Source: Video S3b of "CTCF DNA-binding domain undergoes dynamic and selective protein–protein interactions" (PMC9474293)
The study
The authors use the light-inducible optoDroplet system in cultured human cells, together with purified proteins, to ask whether domains of CTCF interact with themselves and with other nuclear proteins.

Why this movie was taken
It is part of testing the physical properties of opto-CTCF-DBD clusters. HEK293T cells were transfected with the CTCF DBD (zinc fingers 3-7) fused to mCherry and Cry2, which self-associates under blue light. Cycles of 488 nm light were applied before treatment to form clusters. The cells were then treated with 3% 1,6-hexanediol, a compound used to disrupt weak hydrophobic interactions. Single panel, greyscale: the signal should be the mCherry fusion protein (561 nm), imaged live on a spinning disk confocal microscope. The printed clock runs from 0 to 3 min 5 s; 38 frames, about 5 s apart. The length of the scale bar is not stated. Whether blue light continued during the movie is not stated.

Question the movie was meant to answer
Does 1,6-hexanediol affect the light-induced CTCF DBD clusters, and if so how and over what time?

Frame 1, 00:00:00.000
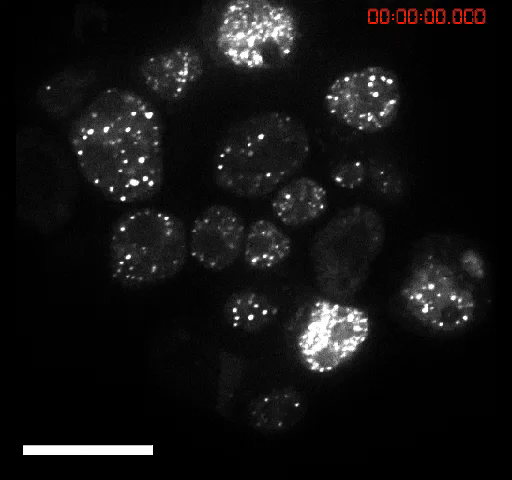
These HEK293T nuclei contain a fusion of CTCF zinc fingers 3-7, mCherry and Cry2, and the fusion is already gathered into clusters. In other work, these fingers contact the core of CTCF's DNA motif, while blue light makes Cry2 self-associate within seconds, bringing its cargo together. Cry2 provides the light-controlled seed; the open question is what the DBD adds, through contacts with itself, other nuclear proteins or chromatin.

The mCherry signal shows discrete foci over a weaker nucleoplasmic pool, so part of the fusion is clustered and part is dispersed or in assemblies too small to resolve. Transfected cells differ widely in expression: two nuclei are crowded with merging clusters, most hold separate foci, and one dim nucleus has almost none, as expected if clustering depends on concentration. Several nuclei have areas poor in fusion, probably nucleoli, with foci around them or near the nuclear edge.

Hexanediol now tests what holds the clusters together. Dependence on weak hydrophobic contacts predicts that foci fade while the nucleoplasm brightens; Cry2 bonds or DNA binding might resist. Cry2 also relaxes over minutes in darkness, so slow loss alone would be ambiguous. Whether the drug has already reached the cells cannot be told from this frame.

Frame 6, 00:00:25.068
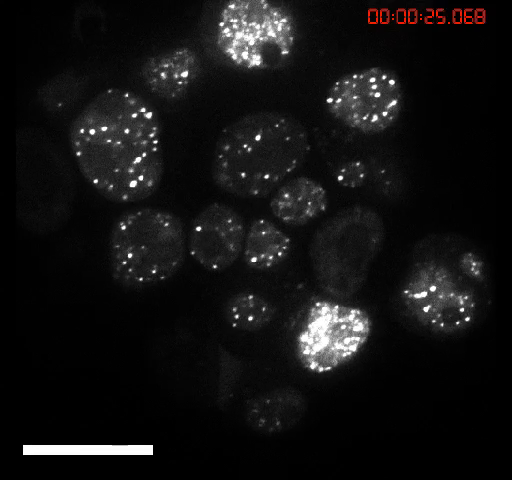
Most DBD clusters are holding together over the first 25 s: nearly every nucleus that began with foci still has them, although about a tenth of the resolvable foci are gone. Across eight clearly sectioned nuclei the nucleoplasmic pool has risen by only about 2%, too little to tell from fluctuation. In other work, hexanediol-sensitive condensates can dissolve within about two minutes (PMC8369800), so this argues against immediate, wholesale melting, provided the drug has already entered, but not against a slower response.

Individual clusters do change. In the large nucleus they shift relative to one another while the bigger ones persist. One small nucleus gains a bright focus at its edge, the small body beside the lower-right nucleus goes from nearly diffuse to punctate, and the lowest nucleus loses its brightest spots. Gains and losses in different cells show that clusters move within the nucleus or through the thin optical section, perhaps with some local coalescence. That movement can hide a modest shared loss. Cry2 bonds, DBD self-contacts or chromatin binding could each support the clusters that remain.

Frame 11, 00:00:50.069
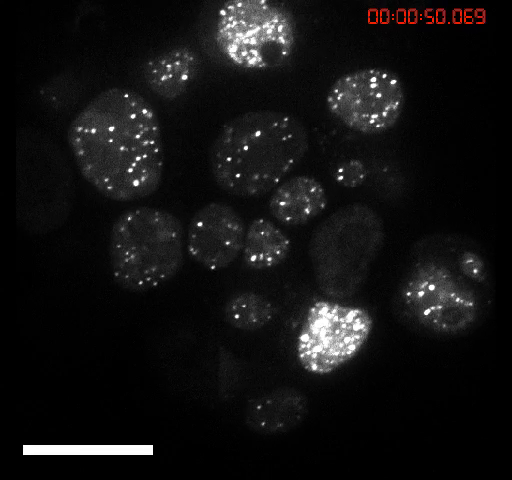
The DBD clusters are beginning to give up fusion protein by 50 s, slowly and only in part. Almost every nucleus that had foci keeps them, but about a fifth of the starting foci are no longer resolved. In eight clearly sectioned nuclei the clustered share of the signal has slipped from about 30% to 25%, while the nucleoplasmic pool has risen about 4%. Foci falling as the pool rises is the direction expected of release, though the change is still small.

Movement is superimposed on this. In the large nucleus many foci can be followed as they move slightly relative to their neighbours, and an elongated cluster near its edge gives way to a row of separate foci, perhaps a loosely joined group coming apart or rotating in the optical section. The small nucleus above the brightest one loses several foci and the nucleus at the lower left dims, while the small nucleus near the centre and the lowest nucleus gain sharper spots. The lowest nucleus's recovery shows that some losses are only clusters leaving the section. In the lower-right nucleus, foci now line up beside a fusion-poor, probably nucleolar region.

The response is too slow for all clusters to depend on contacts that the drug breaks at once, but delayed entry or continued Cry2 activation could also slow it.

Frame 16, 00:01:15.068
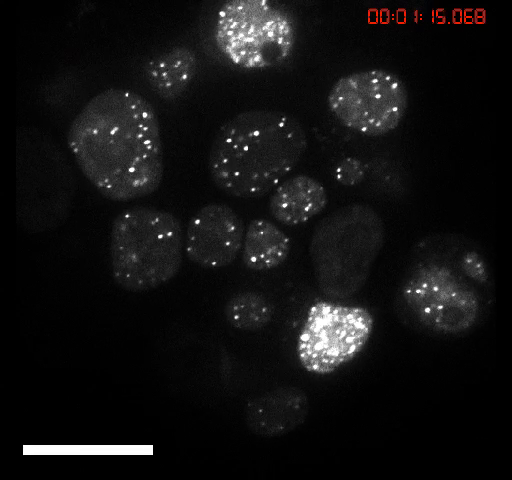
The DBD clusters are now clearly losing fusion protein to the nucleoplasm: by 75 s about a third of the starting foci are gone, and in eight clearly sectioned nuclei the nucleoplasmic pool averages about 10% brighter while the clustered share has fallen from about 30% to 21%. Bleaching cannot brighten the pool, and whole-nucleus signal has hardly changed, so the protein is being redistributed rather than lost. The upper-right and lower-right nuclei show fewer foci, and the lowest nucleus dims. The central oval nucleus keeps its clusters and sharpens, and the lower-left one gains a bright pair, so the loss is uneven.

Some single changes are still movement. In the large nucleus, a prominent focus near the lower edge fades, returns within 5 s, then fades again, which fits passage through the optical section better than dissolution and reassembly. Deeper inside, an elongated focus appears by about 60 s and remains elongated. Two clusters have probably met; slow fusion would suggest viscous or cross-linked material, but simple contact below the resolution limit would look the same.

The lower-right nucleus's row beside the fusion-poor region has largely broken up, so that alignment was transient and gives no evidence of a lasting nuclear constraint.

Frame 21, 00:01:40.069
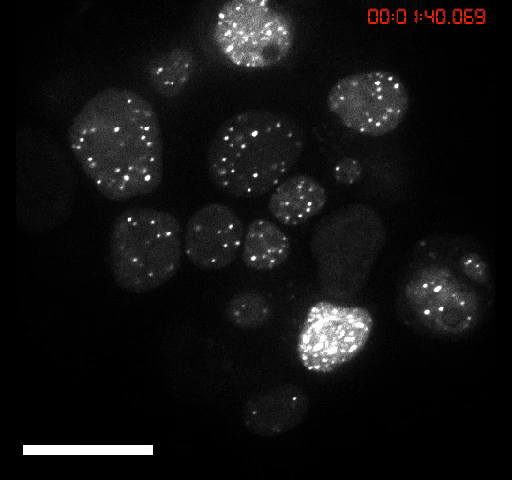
Cluster loss slows in this interval while some of the remaining DBD clusters appear to coalesce. Foci fall only slightly between 1:15 and 1:40, and the nucleoplasmic pool holds at about 10% above its starting level, so the fusion protein already released stays dispersed. In the central oval nucleus, a bright focus and its fainter neighbour draw together, form one elongated body by about 90 s, then a larger, compact focus that persists. The elongated focus inside the large nucleus separates briefly into two at 80 s, looks elongated again at 85 s and is compact by 90 s. Rounding over seconds would suggest that cluster contents can still rearrange and would argue against cross-linked material, although a pair tilting in the thin optical section could look similar, especially in the large nucleus.

Most nuclei keep some foci. In the large nucleus the row along one edge thins while a strong focus builds near the lower margin. The upper crowded nucleus shows fewer, better-separated foci over a brighter, smoother nucleoplasm, and two small nuclei dim as the lowest gains a spot. Partial release, coalescence and movement through the section all contribute to the falling count. Fusion under the drug need not be fusion caused by it.

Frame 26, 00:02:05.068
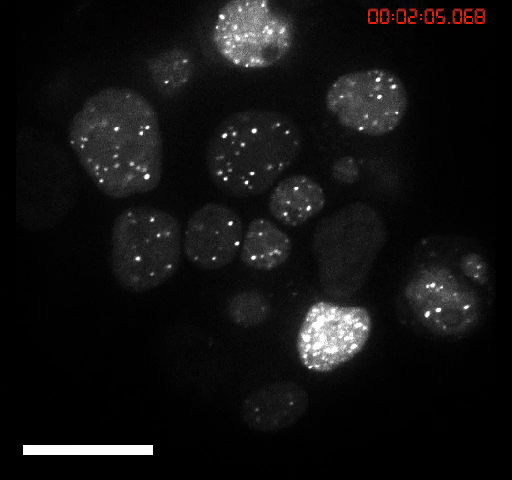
The DBD clusters survive past two minutes in reduced number, and fusion protein continues to pass into the nucleoplasm, whose pool now averages about 14% above its starting level in eight clearly sectioned nuclei. The upper-right nucleus loses or dims many of the foci along its lower margin, and the small nucleus above the brightest one becomes nearly diffuse. Elsewhere, clusters appear: the central oval nucleus gains foci in its lower half, and one in the lower-left nucleus brightens.

In the large nucleus, two bright foci fade sharply between 2:00 and 2:05 while the strongest, close beside one of them, stays intact. A drug acting on shared contacts should not spare one so selectively, so movement through the section is likelier for that pair, on top of the slower shared decline. Several small nuclear profiles dim in their nucleoplasm as well as their foci. They may be the caps of nuclei, where slight focus drift would remove signal, so they are poor evidence for dissolution.

The central oval nucleus's merged focus remains single and compact, modestly supporting coalescence. In the lower-right nucleus, however, an elongated focus resolves into several spots, so contact need not end in fusion.

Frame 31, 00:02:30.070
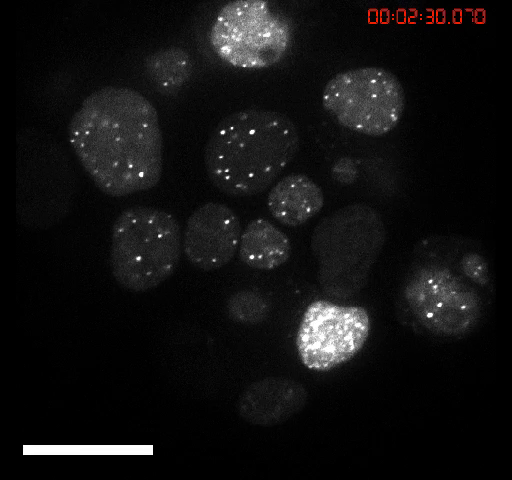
The DBD clusters persist at 2 min 30 s, but only about half of the starting foci are still resolved, with large ones the most durable. In the large nucleus, the strongest focus near the lower margin lasts throughout as several weaker ones around it disappear. The broad oval nucleus to its right likewise keeps its brightest foci in nearly the same arrangement. That stability suggests that these larger bodies are well held together and move little within the nucleus. In other work, small aggregates of Cry2 variants came apart within 10 min in darkness while large ones lasted an hour (PMC5601944), so size-dependent survival need not come from the DBD.

Losses vary between cells. The lowest nucleus becomes nearly diffuse, but it has lost and regained foci before, while the lower-left nucleus keeps foci along its upper margin. In the large nucleus, a bright focus appears at 2:25 and has faded 5 s later, too brief for assembly and dissolution to be the likeliest cause; passage through the optical section fits better. The shared trend is different: the nucleoplasmic pool has climbed to about 16% above its start as the clustered share has fallen to about half, which bleaching or clusters leaving focus would not produce.

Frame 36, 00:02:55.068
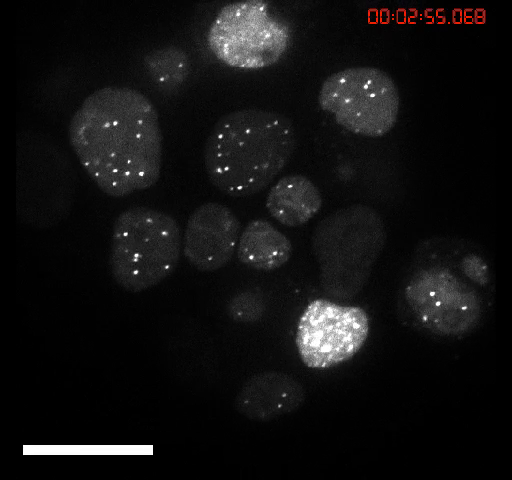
The DBD clusters decline further between 2:30 and 2:55, when about a quarter of those still visible are lost, although local recoveries partly mask it. The upper-right nucleus drops from about 20 foci to 14, the small nucleus beside the broad central one loses several around 2:40, and the nucleoplasm of the upper-right nucleus is now bright and smooth. In eight clearly sectioned nuclei the pool averages nearly a fifth above its starting level.

Some nuclei regain foci. The lowest nucleus, nearly diffuse at 2:30, shows foci again from about 2:40 and has three by now. The large nucleus gains bright foci through its lower half while its strong lower-margin focus stays in place. Clusters moving through the optical section explain this recovery most simply, although renewed assembly cannot be excluded if blue light continued. A faint small nuclear profile near the upper-right nucleus fades as a whole, nucleoplasmic signal included, supporting a focal shift there rather than selective melting.

The pattern is therefore partial dispersal with a resistant remainder. Hexanediol-sensitive contacts may hold part of the clustered protein, while DBD contacts, DNA binding and Cry2 bonds that could hold the rest remain inseparable here.

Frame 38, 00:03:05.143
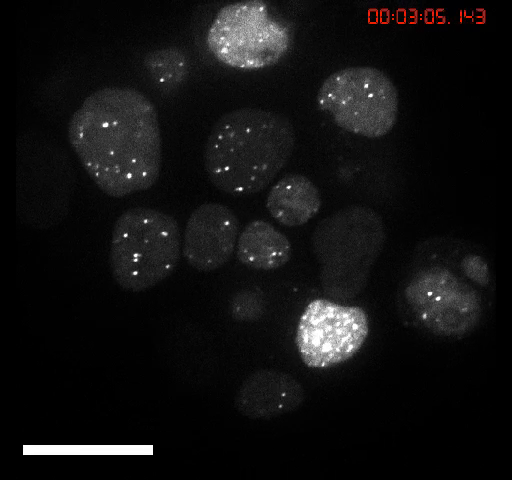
The DBD clusters are reduced but not abolished at the end of the record, 3 min 5 s: roughly 60% of the resolvable foci have gone, and the clustered share of the signal in eight clearly sectioned nuclei has fallen from about 30% to 14%. Their nucleoplasmic pool stays about 17% brighter than at the start, while whole-nucleus signal is only about 5% lower, so most of the missing cluster protein has dispersed within the nucleus.

The last 10 s bring mainly local changes. The lower-left nucleus keeps almost the same arrangement of foci, and its uppermost one brightens. The broad nucleus beside the large one loses or dims foci along its upper right side, while a smaller oval nucleus below it gains a bright focus between 3:00 and 3:05. Clusters crossing the optical section explain such opposite changes better than melting. In the large nucleus, two adjacent foci appear as one dominant body at 3:00, then as two again 5 s later, as they did around 2:45; the weaker partner dims in between. A cluster slipping out of the section can thus mimic fusion.

Weak hydrophobic contacts may therefore support part of the clustered protein, with a remainder that outlasts three minutes, if the drug caused the decline. Cry2's own contribution remains unseparated from that of the zinc fingers.

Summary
In these HEK293T nuclei, the CTCF DBD-mCherry-Cry2 fusion is shared between clusters and a dispersed nucleoplasmic pool. Cry2 seeds assembly under blue light; DBD contacts and DNA binding may help hold it, and in other work the CTCF zinc fingers mediate clustering (PMC11194110). Cell-to-cell differences fit concentration-dependent clustering: two bright nuclei start packed with foci and one dim nucleus stays almost without them.

Cluster loss begins within the first minute and continues throughout, with a pause near 1:15-1:40. About four fifths of the foci remain at 0:50, about 60% at 1:40, half at 2:30 and under 40% at 3:05. Over the same time the nucleoplasm becomes smoother and, in seven of eight clearly sectioned nuclei, 12-27% brighter, while their whole-nucleus signal falls only about 5%. Clustered protein is thus mostly returning to the dispersed pool. Movement through the optical section explains brief appearances and losses on top of this trend, and a focal shift probably explains a few small profiles that fade whole.

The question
Yes, in part. Clusters are not abolished within 3 min 5 s, but they decline gradually: in the eight nuclei their share of the signal falls from about 30% to 14%. In the companion movie, inferred to be the untreated cells of Video S3a, the share falls only from about 31% to 25% over 3 min, foci drop by about 10-20%, and the pool rises about 7%, mostly late. Most of the loss here is therefore absent without treatment, which supports partial hexanediol sensitivity with a resistant remainder.

Three limits remain. Each condition is one field of cells. Drug entry time and blue-light status are unknown, and a difference in light history would let Cry2 relaxation contribute. Cry2's bonds are not separated from those of the zinc fingers.

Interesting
1. Fusion-poor, probably nucleolar areas become less distinct in the upper crowded, brightest and dim nuclei, while one in the lower-right nucleus stays visible to the end. Released fusion might enter nucleoli, or hexanediol might disturb them; a focal shift could look similar. Confidence is moderate for the change and low for the cause. Image a nucleolar marker in z-stacks, with and without drug.

2. Nuclei respond unequally. The upper crowded and upper-right nuclei become largely diffuse, whereas the central oval nucleus keeps about 17 of 20 foci despite a dim nucleoplasm. The brightest nucleus still shows many clusters, but its background also rises strongly, so it is not simply resistant; signal saturation limits its measurement. Expression alone may therefore not set resistance; drug entry or chromatin state could contribute. Confidence is moderate. Measure the clustered fraction against expression in whole nuclei, and test a DNA-binding mutant and Cry2-mCherry alone.

3. The upper crowded and upper-right nuclei develop notches by 1:40 that persist to the end, and the upper-right nucleus's profile widens by about a tenth. Hexanediol might alter chromatin or the nuclear envelope, or neighbouring cells might press on them. Confidence is fairly high for the shape change and low for the cause. Follow lamin and DNA labels alongside a vehicle control.

